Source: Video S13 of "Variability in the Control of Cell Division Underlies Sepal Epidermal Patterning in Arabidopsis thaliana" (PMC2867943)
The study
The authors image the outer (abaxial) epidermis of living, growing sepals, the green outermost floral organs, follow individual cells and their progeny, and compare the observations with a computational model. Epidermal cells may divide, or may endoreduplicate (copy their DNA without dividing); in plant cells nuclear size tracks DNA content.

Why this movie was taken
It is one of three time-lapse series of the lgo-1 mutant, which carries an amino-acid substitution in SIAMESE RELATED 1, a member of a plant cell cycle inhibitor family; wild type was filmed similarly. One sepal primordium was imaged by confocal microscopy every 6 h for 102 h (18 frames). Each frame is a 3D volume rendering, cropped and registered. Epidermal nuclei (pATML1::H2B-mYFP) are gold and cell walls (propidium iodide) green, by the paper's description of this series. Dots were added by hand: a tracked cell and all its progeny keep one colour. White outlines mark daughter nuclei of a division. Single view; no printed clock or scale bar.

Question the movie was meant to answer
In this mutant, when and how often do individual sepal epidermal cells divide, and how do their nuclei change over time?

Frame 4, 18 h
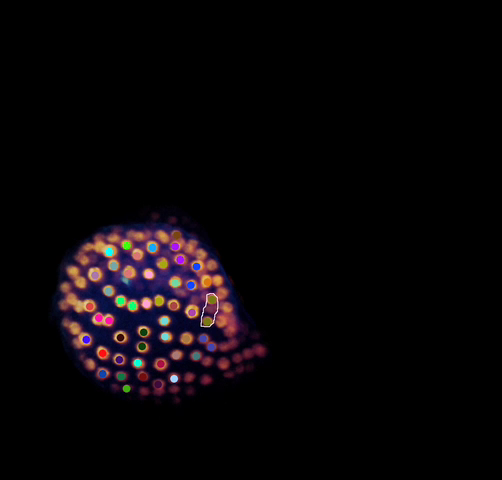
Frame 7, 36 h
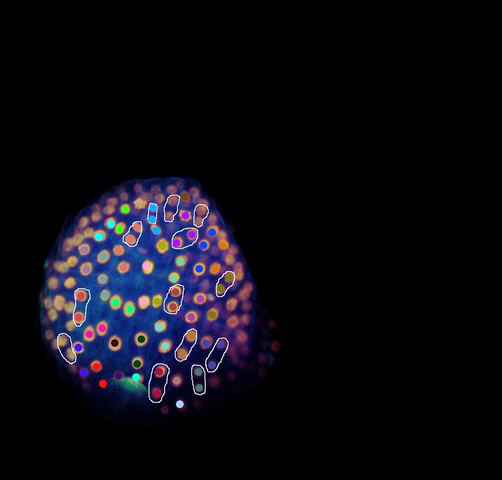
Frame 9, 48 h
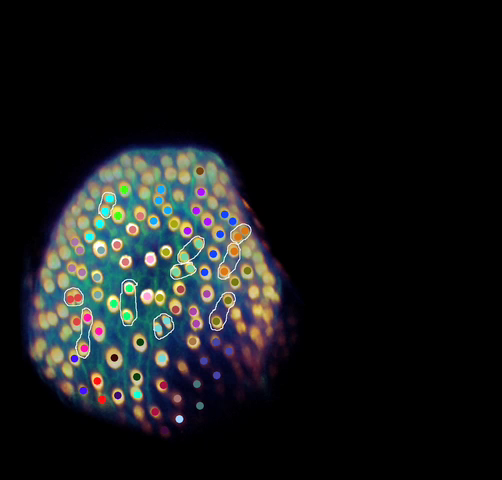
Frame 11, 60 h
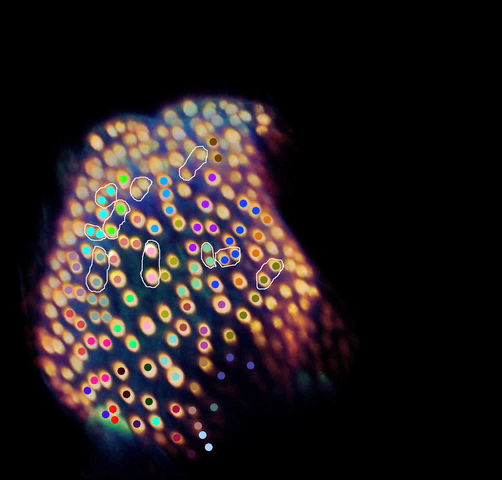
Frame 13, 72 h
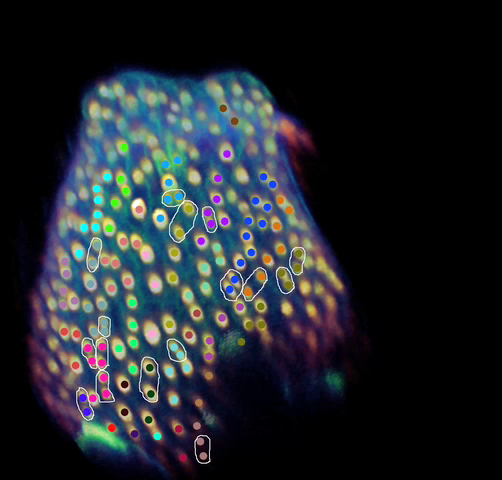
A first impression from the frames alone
The longest-pausing, largest-nucleus cells come from adjacent founders that already had comparatively large nuclei at 6 h. Frames: these mid-sepal founders were among those with larger nuclei at 6 h and split by 12 h. Their daughters then gave the longest recorded pauses (pale-pink until 60 and 84 h, one spring-green cell until 96 h) and again the largest nuclei. A pale-pink cell born by 60 h is still undivided with a large nucleus at 102 h. Established: other work on sepals links high ATML1 in G2 to giant cell fate, with LGO acting downstream. Inference: a regional or inherited giant-cell-like state may persist through mitosis here, showing as slow cycling and nuclear growth because the SMR1 block is weakened. These could be would-be giant cells that divide late. Two clones cannot separate inheritance from position.

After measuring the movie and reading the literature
Big early nuclei weakly, unreliably linked to slow descendants
In a mutant sepal a few neighbouring cell families contained cells that waited three or more days before dividing while their nuclei grew, but how large the founder's nucleus was early on did not reliably forecast this, and mostly showed which founders were about to divide.

First, what is missing. The claim needs DNA content or 3D nuclear volume, ATML1 levels, and matched wild-type positions; none could be measured from these renderings or was measured here. Video S12 was not quantified.

The first reader proposed that two adjacent clones, pink and spring green, gave the slowest cells with the largest nuclei because their founders already had large nuclei, suggesting a giant-cell-like state lasting through mitosis.

The events are real. The founders are neighbours, rank 5 and 10 of 36 in nuclear size at 6 h, and divide by 12 h. One spring daughter waits 84 h and one pink daughter 72 h before dividing, against a median completed cycle of 24 h, and their nuclei about double in area. These two cycles lie beyond the visible bars of the paper's own lgo-1 histogram, Fig 6C.

The superlatives fail. Yellow, dark-green and olive daughters stay undivided for 84-90 h, two founders never divide in 84 h, and other clones match or exceed the nuclear size.

Does founder size forecast pausing? Mostly no. Rank correlations are near zero (rho 0.005 and 0.07, n 20 founders). Large early nuclei do identify founders about to divide (7 v 15 founders, p 0.005; S14 10 v 13, p 0.03), as expected from the paper's 2C/4C statement. Within the 7 founders dividing at 12 h, size has no predictive value. But one test leans the other way: daughters lasting at least 60 h occur in 5 of 9 large v 1 of 8 small founders here and 2 of 6 v 0 of 7 in S14. Neither is significant alone (p 0.13, 0.19), the pooled result is borderline and post hoc, and the lean vanishes at 42 and 48 h. A weak effect cannot be excluded.

Position is the steadier correlate. Waits lengthen toward the base and midline (53 cells), and founder height tracks mean daughter duration in both series (rho about 0.5, 23 and 22 founders). Sisters are only weakly alike across 30 pairs (p 0.09-0.10), which speaks against, but does not rule out, inheritance. Late nuclear size follows time since division.

The nearest opened paper, PMC10680605, shows a basipetal division gradient in lgo-2; PMC5333958 ties giant fate to ATML1 in the current G2. I judge the observation partly right. A positional and stage explanation is most likely; the giant-like state, regional or inherited, is untested.

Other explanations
Regional giant-cell-like state, not inherited (about 15%). For: pausing daughters of spring, pink and yellow lie in one row at 12 h (x 121, 146, 159; y about 300); position correlations. Against/limits: correlation of remaining wait with the 3 nearest other-clone neighbours is borderline (rho 0.26, p 0.055); 'giant-like' is untested.

State inherited through mitosis (about 10%). For: >=60 h daughters in 7 of 15 large v 1 of 15 small founders over both series (pooled by hand, post hoc); partial correlations given height about +0.3 in S13 and +0.29 in S14 red channel (p 0.12-0.20); the S14 light-cyan founder, among its two largest, gave two daughters undivided 66 h with growing nuclei. Against: sisters only weakly alike (rho 0.22, p 0.10; permutation p 0.09, 30 pairs), e.g. spring 84/36, yellow 90/30, olive 84/18 h; no effect at 42 or 48 h; S14 leaf, third largest, gave 18- and 12-h daughters; S14 relation falls to 0.09 with the luminance channel.

Tracking or size artefact (about 5%). The four key clones were checked by eye, but frames 1-2 are foreshortened.

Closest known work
PMC10680605 (opened, passages; nearest): lgo-2 live imaging, division in a basipetal gradient, more daughters per lineage, few or no never-dividing cells. Same: position governs division in lgo. Differs: no founder nuclear size v descendant pause in the passages read.

PMC2867943 (opened): source; cell-cycle-stage nuclear sizes, variable cycles, Fig 6C lgo-1 durations. Differs: no lineage correlation found.

PMC5333958 (opened, passages): ATML1 in G2, not G1, predicts giant fate in that same cycle; LGO acts downstream. Differs: not persistence through mitosis.

PMC12599956 (opened, passages): giant cells arise randomly, then cluster as neighbours divide. Differs: concerns giant cells, not slow lgo clones.

PMC6478688 (not opened, abstract in search): asymmetric divisions produce sibling cycle-length outliers; analogy only.

Left as new: individual 72- and 84-h cycles ending in mitosis in lgo-1 with nuclear growth (2 cells), and an unproven lean toward large founders.

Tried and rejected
First linker misassigned spring-green sisters; corrected, checked by eye. Automatic outline detection often failed and was used only as a bonus. Wrong detections (black founder; cyan at 6 h) excluded; nine S14 clones with unreliable links dropped. Basal v apical sister bias: none (p 0.45, 28 pairs). S14 raw correlation of size with mean daughter duration (rho 0.45-0.47, p 0.03-0.04) not accepted: weaker given height, 0.16 with luminance. The missing test that handles unfinished cycles was run on request; its 60-h cut leaned against my first reading, so I lowered confidence and changed 'not supported' to 'cannot tell'. Not run: S12, wild-type match, 3D nuclear volume, integrated H2B, ATML1.

